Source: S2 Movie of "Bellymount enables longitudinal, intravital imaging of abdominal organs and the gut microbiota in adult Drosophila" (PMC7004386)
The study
The authors glue the ventrolateral abdomen of an adult fly to a glass coverslip with clear Elmer's school glue (polyvinyl acetate), so that internal organs can be viewed through the cuticle. Flies are chilled on ice before gluing. During imaging, a second coverslip on spacers gently compresses the abdomen; it is taken off before the release step.

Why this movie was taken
It documents the release step at the end of an imaging session. One fly (the paper says all experiments used adult females; genotype not stated) is on the imaging coverslip, with its abdomen on the dried glue. The experimenter works the tip of fine Dumont #5 forceps under the thorax to try to pry the animal off. Single-panel colour brightfield view, taken with an iPhone 5S on a Zeiss Discovery V8 stereomicroscope; no fluorescent markers. Frame interval, playback speed and scale are not stated.

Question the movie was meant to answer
What happens to the glued fly when it is pried with forceps, and what are its condition and behaviour during and after the attempt?

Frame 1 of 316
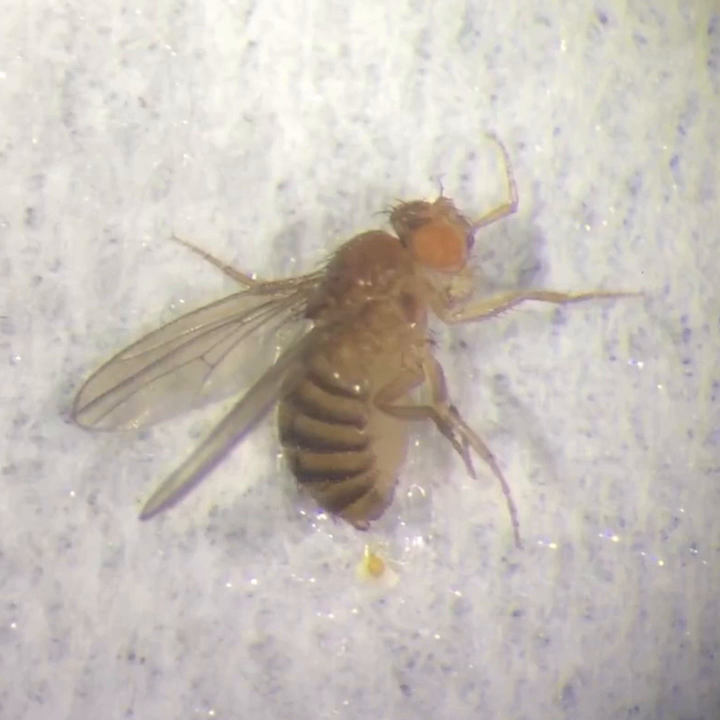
The system is a whole adult fly held to the coverslip by the cuticle of one side of her abdomen. Banded, sclerotised tergites cover her back, while thin, pliable pleural cuticle along the flank and belly lets the abdomen swell with food and eggs; its relative transparency is what makes gut and ovary visible in Bellymount. The same wall holds in the hemolymph of an open circulation, so a tear would cost her fluid and pressure. Prying under the thorax will therefore test whether the dried glue gives way before the cuticle, and whether the thoracic ganglia and muscles can still drive the legs and wings after chilling, gluing and compression.

For now she lies on her side, before any forceps appear. Her abdomen is rounded, with no visible rupture, and its banding up to a tapered tip fits a female. Head, wings and visible legs look intact; the legs are splayed and the wings held away from the body, so the glue seems not to bind every appendage. A small yellow deposit just behind the abdominal tip is probably excreta, which would mean the gut was emptying, though leaked fluid can't be excluded. One still cannot show whether she is immobile, anaesthetised or active.

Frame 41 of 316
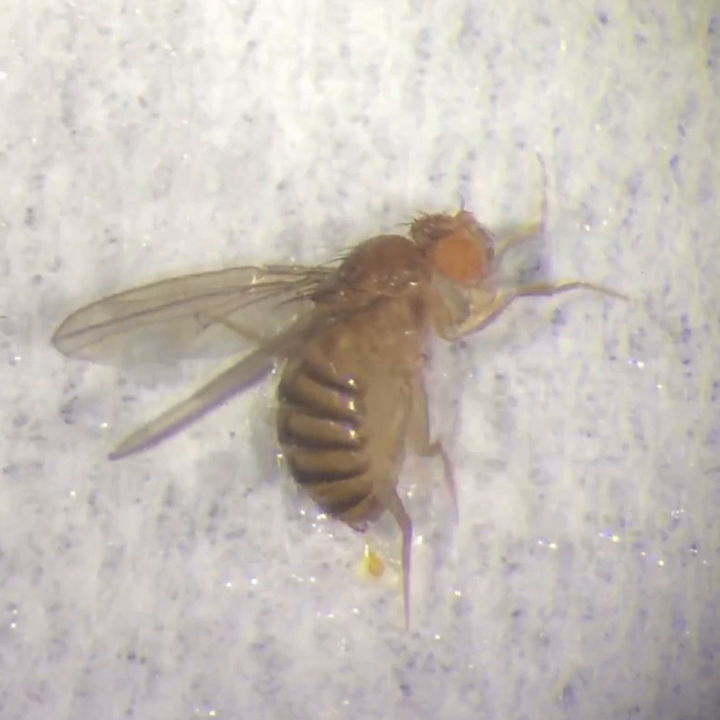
The fly is awake and struggling against her tether: before any forceps appear, she flexes her waist and sweeps her legs. She holds nearly still at first, then her hind legs extend, fold and extend again alongside the abdomen, while the forelegs swing close together and later separate. Such repeated, differing leg movements imply that thoracic motor circuits and leg muscles work after chilling and gluing. They look like kicking or a search for footing, though attempted grooming is possible.

Her head and thorax pitch toward her ventral side, then swing partly back, while the abdomen keeps its place beside the unchanged yellow deposit. The glue therefore still holds the abdominal cuticle, and the flexible joint with the thorax takes up the motion. Both wings tilt mainly with the thorax, so this is not evidence of flight-muscle activity. The abdomen stays rounded with no visible leak, so her effort has neither freed her nor obviously torn the wall.

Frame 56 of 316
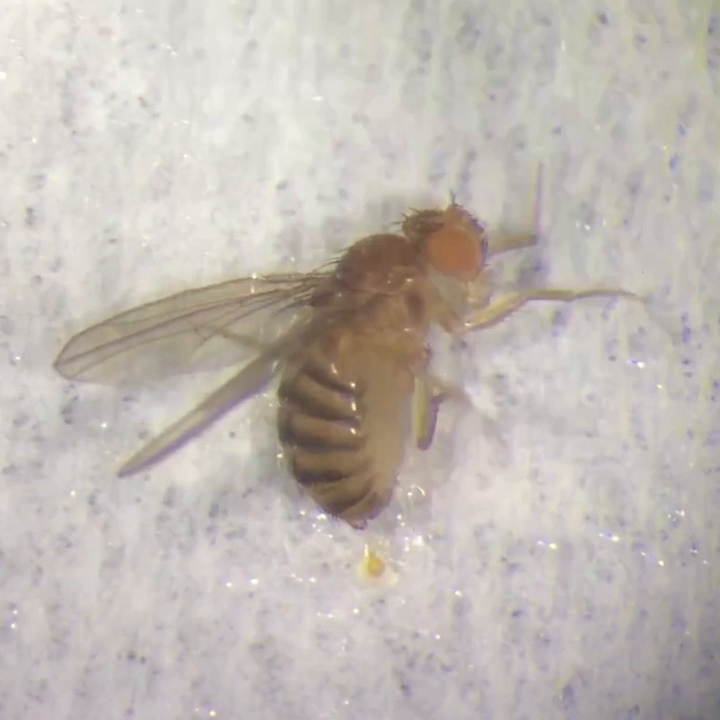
The fly keeps struggling, with the legs carrying most of the effort: the hind and middle legs beat beside her abdomen, while the forelegs work more slowly. A rear leg reaches past the abdominal tip, folds in, extends twice more and ends tucked up. Meanwhile one foreleg swings down until it overlaps its partner, lingers there, then lifts again as the partner stays stretched forward. Each leg pair has its own neuromere in the thoracic ganglia. The mismatched timing argues against the shared rhythm of a walking gait and looks more like searching or kicking, probably because the legs find little firm footing to signal load. The foreleg overlap could be brief rubbing, but no sustained grooming is evident.

Her head and thorax tip slightly back toward the dorsal side, and the wings tilt with them, so the waist still gives. Her abdomen stays fixed and rounded, without visible leakage: without forceps, her legs have not broken the glue bond.

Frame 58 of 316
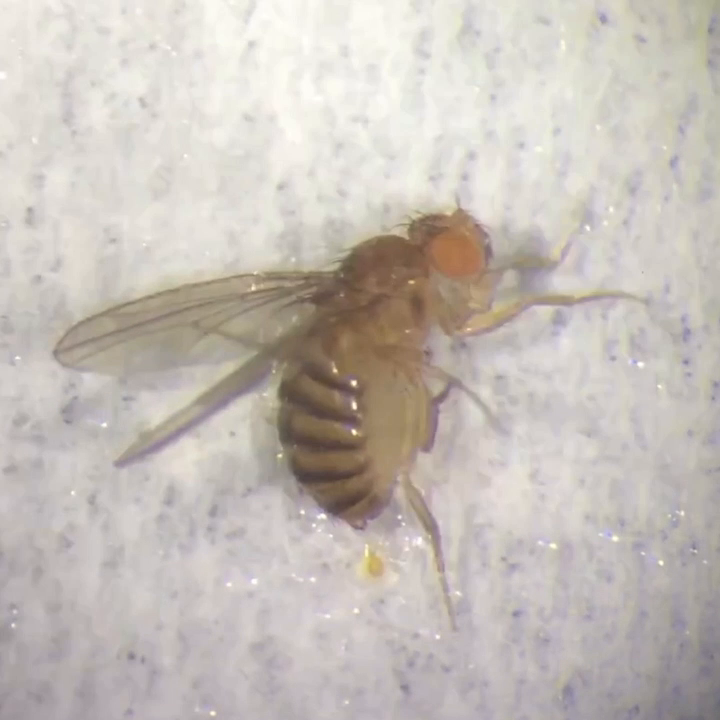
A shadow now sweeps over the kicking fly, coming from ahead of her and crossing her head and thorax for about one frame before the light returns. It probably comes from the experimenter's approaching hand or tool, and it is the first outside cue her eyes receive. In other work, a sudden dimming makes flies move more, as a predator's shadow would (PMC10135638). In the frame after the shadow crosses her head, a rear leg that was tucked beside the abdomen straightens and ends stretched well past the abdominal tip. She was already kicking this way in full light, so the shadow need not have caused it.

Straightening the leg takes coordinated drive to the muscles that swing the femur and extend the tibia, so motor output to the rear legs is still strong. One foreleg stays stretched forward while its partner, upright until now, drops partway toward it; such unequal timing again fits searching or kicking better than walking. Her head and thorax hardly tilt and her abdomen stays put, rounded and without visible leakage, so the bond still holds.

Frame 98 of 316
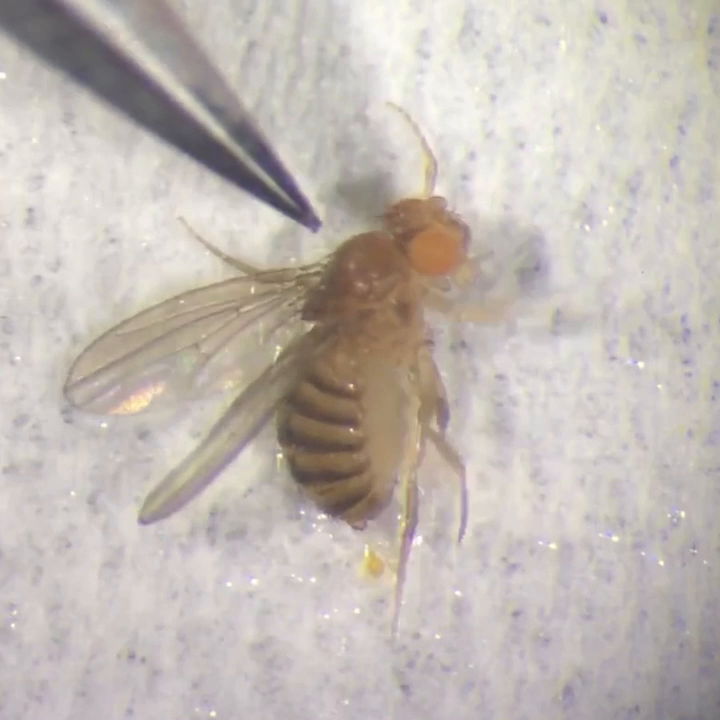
The fly now bends away from her belly as the forceps close in on her back, with their tip ending just short of the thorax. No contact or prying is clear, so the movement looks like her own muscles at work. Her head and thorax first tip slightly ventrally, then swing back dorsally as the forceps enter, and the wing tips drop as the thorax turns about the waist. By the end more of the wing blade faces us, suggesting the thorax has also rolled.

A foreleg rises past her head when the forceps are still distant, disappears from view, then rises again, so this reach needn't be a response to them. Late on, a leg, probably a middle leg from the underside, emerges beyond the wing on her dorsal side while the other foreleg blurs with speed. That could be defensive, triggered by sight or air movement, or continued searching. The rear legs keep shifting too, yet her abdomen stays fixed and rounded without visible leakage: the glue still holds.

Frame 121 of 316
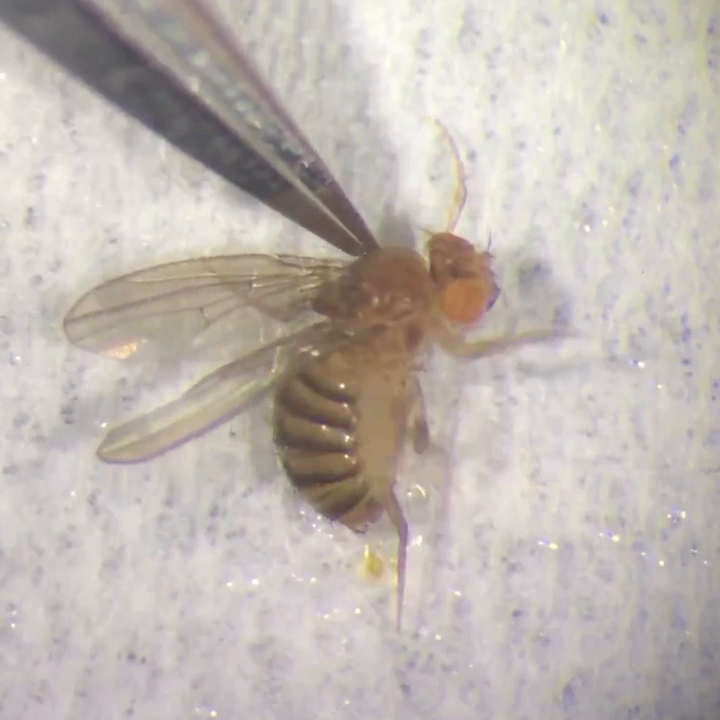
The fly turns away from the approaching forceps: her head and thorax swing toward her ventral side, reversing the earlier dorsal bend, and both wing tips rise as the thorax turns about the waist. Much of this turn precedes visible contact, so her own muscles probably start it, as avoidance or continued struggle. Only late does the tip reach the dorsal edge of the thorax, perhaps starting to slide beneath it, and a push may add to the last part.

A foreleg stays raised past her head, while another front leg sweeps between forward and rearward postures and a rear leg folds and extends repeatedly. Thoracic motor output thus persists up to contact. In other work, touching thoracic bristles can evoke targeted scratching; here no leg reaches for the tip, and the one beyond the wing disappears behind the blade.

Her abdomen remains anchored and rounded beside the same deposit, without visible leakage, so neither glue nor body wall has visibly given way.

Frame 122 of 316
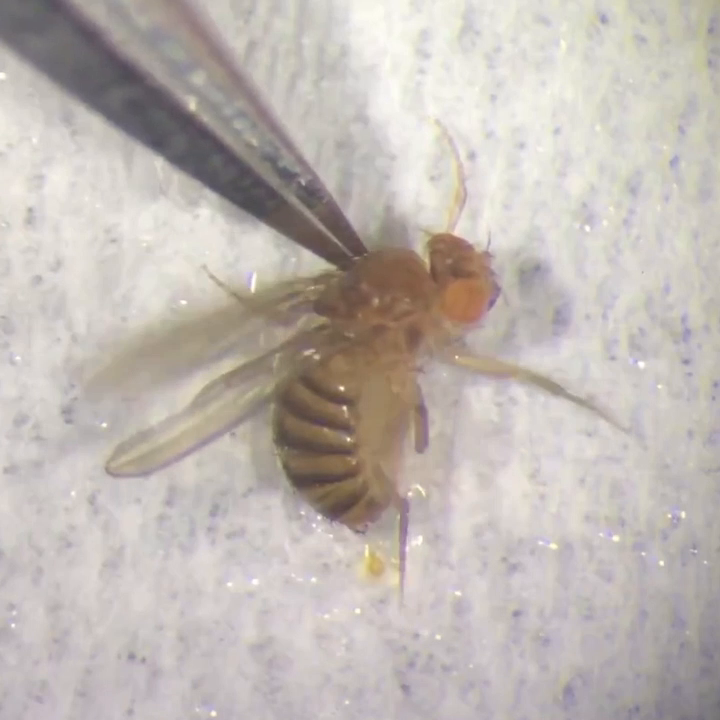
The fly moves one wing on its own hinge for the first time. The wing nearer the forceps swings its tip back toward the abdomen within a single frame, fast enough to blur, while her head and thorax barely shift and the other wing dips only slightly. Thoracic rotation therefore cannot explain it. Her small wing-hinge muscles may be pulling the wing back, perhaps as a flick triggered by touch, but the forceps tip has also slid along the thorax toward the wing base and could have pushed it. One stroke does not show that the flight muscles are working.

A leg tip re-emerges beyond that wing on the forceps side, and may have knocked the blade as it passed. In other work, touched wings or thoracic bristles evoke leg sweeps or kicks; this could be one, though the leg does not reach the metal. The extended front leg swings rearward and a rear leg draws in slightly, so struggling continues. Her abdomen remains fixed and shows no leak.

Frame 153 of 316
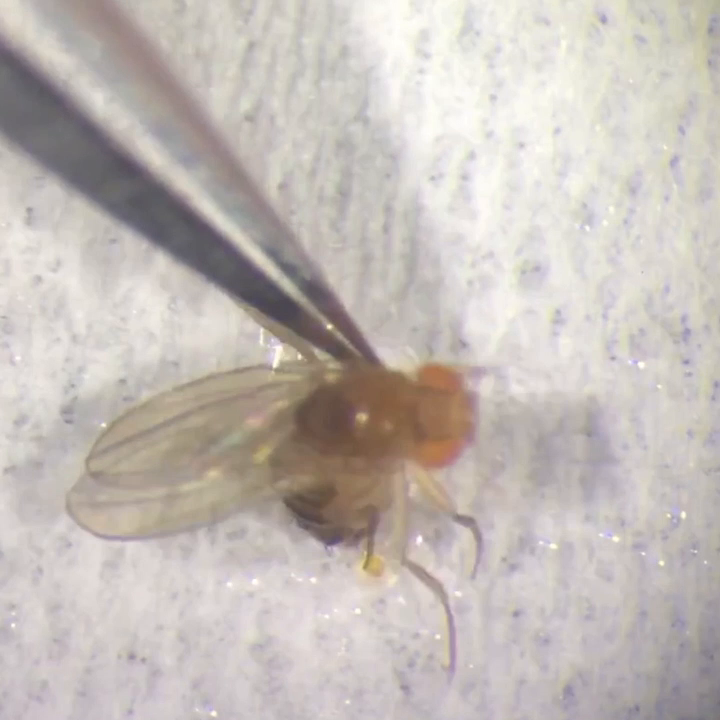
The fly's thorax is now being levered up and rolled while her abdominal cuticle still resists. With the forceps tip at its edge, the thorax travels toward her abdominal tip and turns until her back and both eyes face us, and the head's shadow separates further from her, suggesting lift. The steady, one-way displacement that follows the metal points to prying rather than her own muscles.

Her abdomen stays beside the deposit but looks shorter, partly because thorax and wings now cover it. Its front may also be tilting up as the bond peels from the waist backward, but the glued surface is hidden, so release isn't established. The visible wall shows no tear or leak.

The flicked wing settles beside its partner and both stay folded, without flapping. About halfway through, one hind leg sweeps past the abdominal tip and sets its foot on the yellow deposit, where it stays while the thorax is pulled along. She may be bracing against the pull, or the foot may have stuck to the deposit or the glue. The other legs keep moving: the forceps-side leg ends along the metal, perhaps bracing or simply pinned, while others reach ventrally. Motor output therefore survives the pull.

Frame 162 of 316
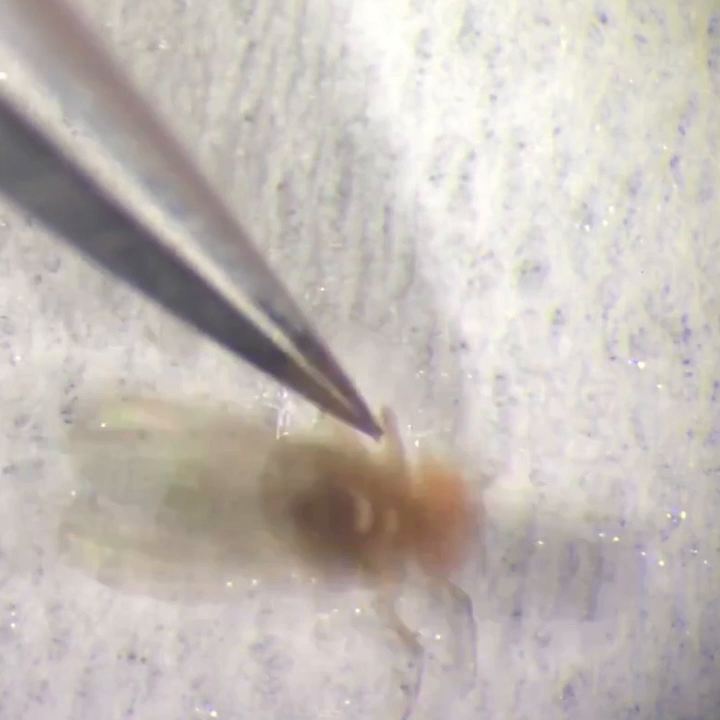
The fly probably comes loose here, and her own effort may add to the pull. At first the thorax travels ventrally with the advancing forceps, covering more of the abdomen, while a leg beside the head sweeps in and out and ventral legs stretch and fold. Then her folded wings separate, the forceps-side blade swinging outward, and in the next recorded frame her whole body shifts farther than the metal and blurs.

The wings, previously folded through the prying, may be opened by hinge muscles for an escape attempt. In free flies, take-off pairs wing raising with a thrust of the middle legs, but no jump stroke is visible. Elastic recoil as the bond failed could also explain the lurch. Blur, from speed or lifting out of focus, does not prove wingbeats.

Thorax and wings now hide the abdomen's former attachment site and the deposit, so neither complete release nor an intact abdominal wall can be confirmed, though no fluid is visible.

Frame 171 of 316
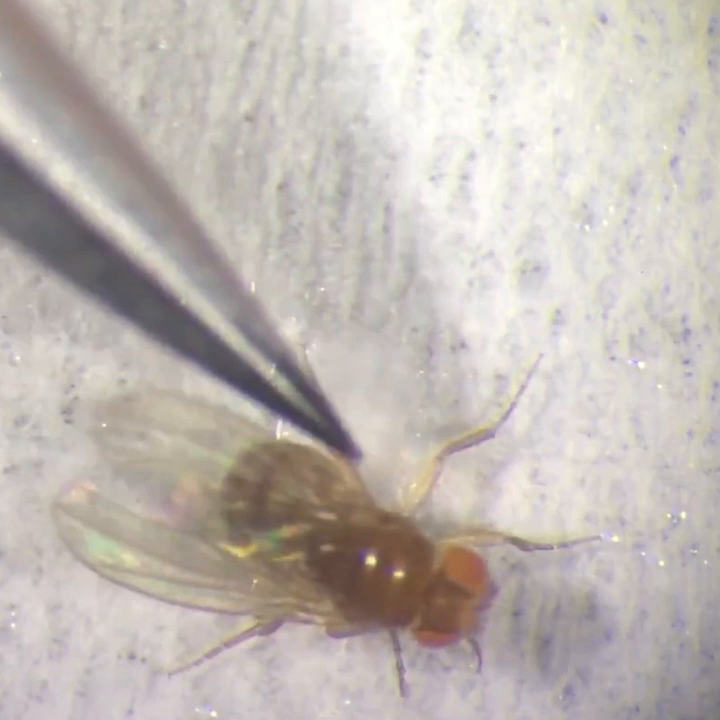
The fly is now back-up with legs reaching out on both sides, so the prying has turned her from lying on her flank into something close to a standing posture. Her body sharpens at once after the lurch and the wings rest half-parted over her back, so the earlier blur was a brief movement or lift out of focus, not sustained wingbeats.

Her head and thorax then pivot slightly away from the metal while the abdomen shifts little. The forceps-side middle leg, at first against the tip, pulls in, swings forward and straightens within a few frames, as a foreleg stretches ahead and the far hind leg reaches back. This probably reflects search for footing, with load sensors in the legs helping to set a stance; no walking follows yet.

Her banded abdomen is visible again, rounded and without leakage on its upper side. The new orientation supports release, but her underside is hidden, so residual glue or forceps pressure could still hold her.

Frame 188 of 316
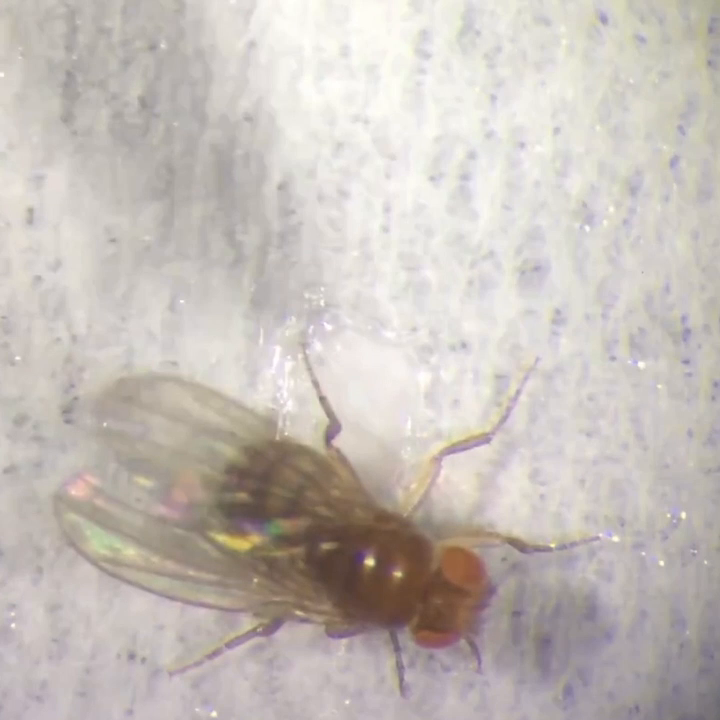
The fly now holds a wide stance without help, with her abdomen off most of the glue that held it. The forceps draw back across her wing and leave, yet her head, thorax and feet hardly move. Only the far wing shifts: it tips outward by about 2° while the metal is still at her flank, then drifts back as the metal leaves, as a passive hinge would. Forceps pressure therefore no longer explains her posture. Leg motor neurons are probably keeping a steady muscle tone, adjusted by load and joint sensors.

Her stillness contrasts with the earlier kicking. In other work, flies freeze after a visual threat (PMC6135764), and ground contact can quiet searching; exhaustion is also possible. She shows no clear response as the metal passes over her, but it need not have touched her.

The withdrawal uncovers a smooth, bare patch between her hind and middle legs. It lies where the front and belly side of her abdomen were held at the start, so it is probably the vacated glue, and the main bond has probably broken. The forceps-side hind leg ends in glistening material at the edge of this patch, so that foot could be stuck. Her abdomen remains rounded and its upper wall shows no leakage, but her underside is still hidden.

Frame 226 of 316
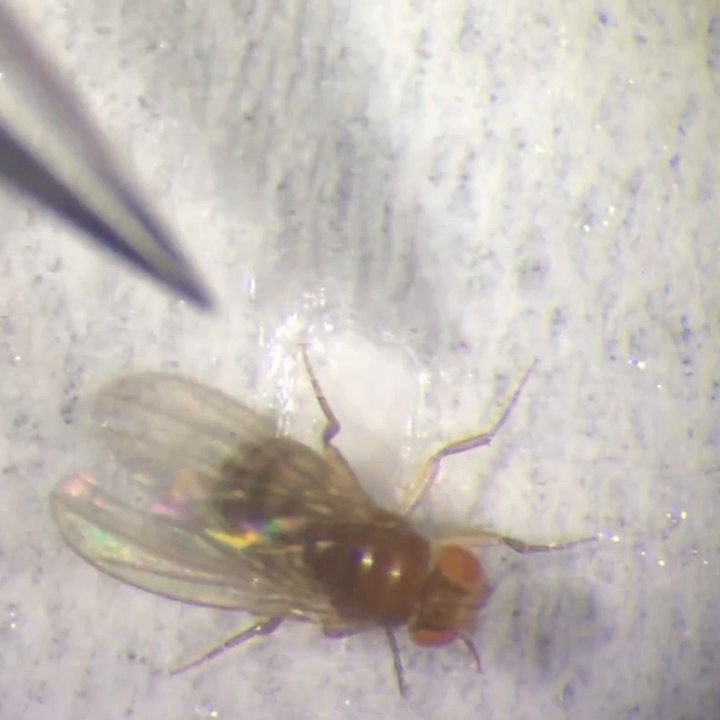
The fly stays motionless through both the withdrawal and the return of the forceps: all visible feet keep their positions, and neither head nor wings make a clear movement as the tip comes back to just short of the hind foot and wing on that side. Before prying, she turned away from a similar approach before visible contact, so her behaviour has changed even though the stimulus is comparable.

She may be freezing. In other work, flies that see a looming object can become completely immobile and hold even odd postures for long periods, and the descending neuron pair DNp09 is needed for this (PMC6135764). Fatigue, a slow approach that stimulates her eyes weakly, or a hind foot caught in glue could also explain it. Her spread stance argues against complete loss of leg tone, but a stuck foot could help hold that posture.

Her upper abdominal wall still looks rounded and shows no leakage. Because she has not stepped, it remains unproven that every foot is free.

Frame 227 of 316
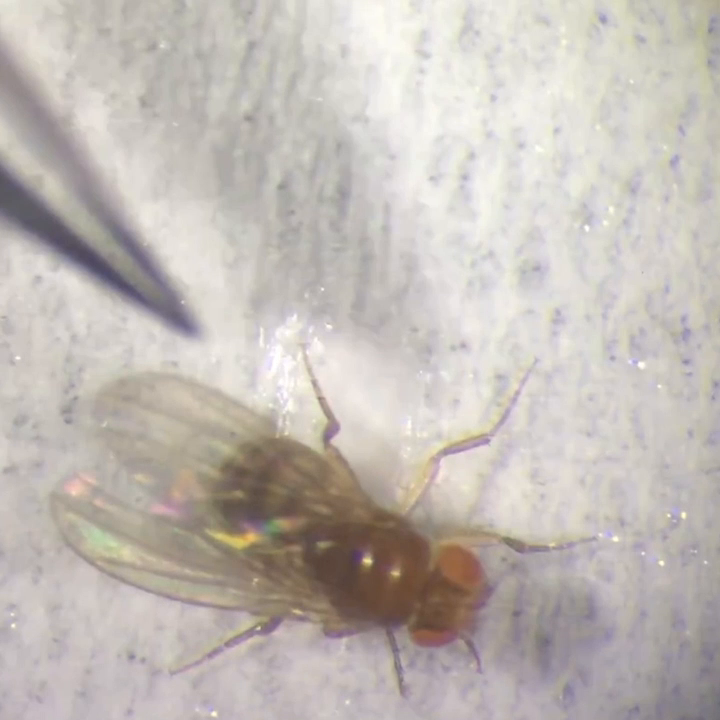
The fly does not visibly respond as the forceps tip shifts away from her hind foot and closer to the edge of the wing on that side. Her feet, head and wings keep their positions, and the metal still stops short of the blade, so touch-sensitive bristles on the wing have probably not been stimulated; any cue so far would be visual or from air movement.

One frame step may be too short for a reaction to appear, so this adds little to the case for freezing over fatigue or a stuck hind foot. Contact with the wing or leg would be a stronger test, because in other work touching bristles on the wing margin triggers a swift kick (PMC7414864). Her upper abdomen is unchanged, and whether the hind foot is free is still untested.

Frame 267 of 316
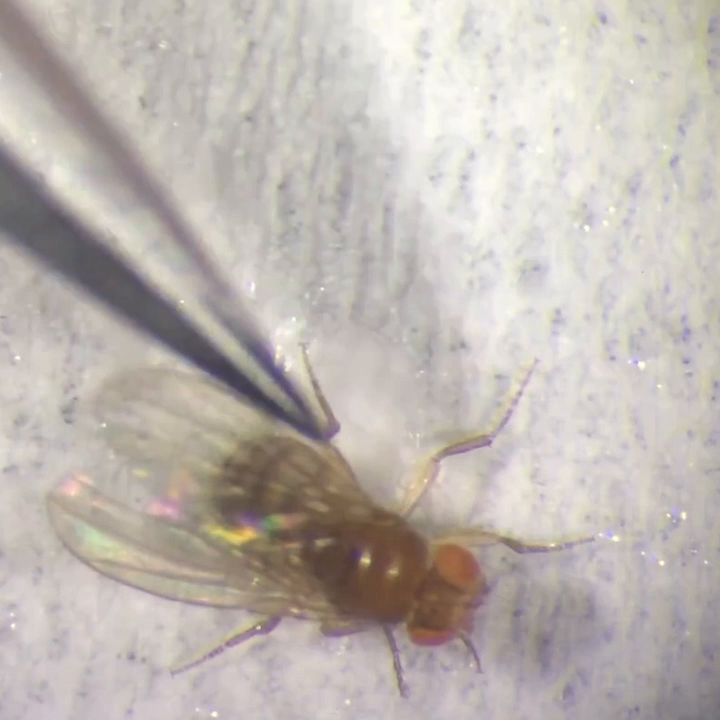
The fly holds her stance even as the forceps reach her body outline, which makes her stillness more striking than before. The tip slides over the base of the near wing to the edge of the abdomen, then shifts sideways to the bend of the hind leg on that side. All visible feet stay planted and the wings stay half-parted; head and thorax shift by a hair at most, which a slight push could explain.

If the metal is touching her, bristles and strain sensors in the wing, flank and leg should be signalling to the thoracic ganglia. In other work, touching bristles on the wing margin evokes kicks even in decapitated flies, so the thoracic circuits can do this alone (PMC7414864). No kick appears here, so that reflex may be suppressed during freezing, or weakened by fatigue or injury. The tip may also be hovering above her, since this view cannot give its height.

Her hind foot stays in the glistening material, so it may still be stuck. Her upper abdominal wall shows no leakage.

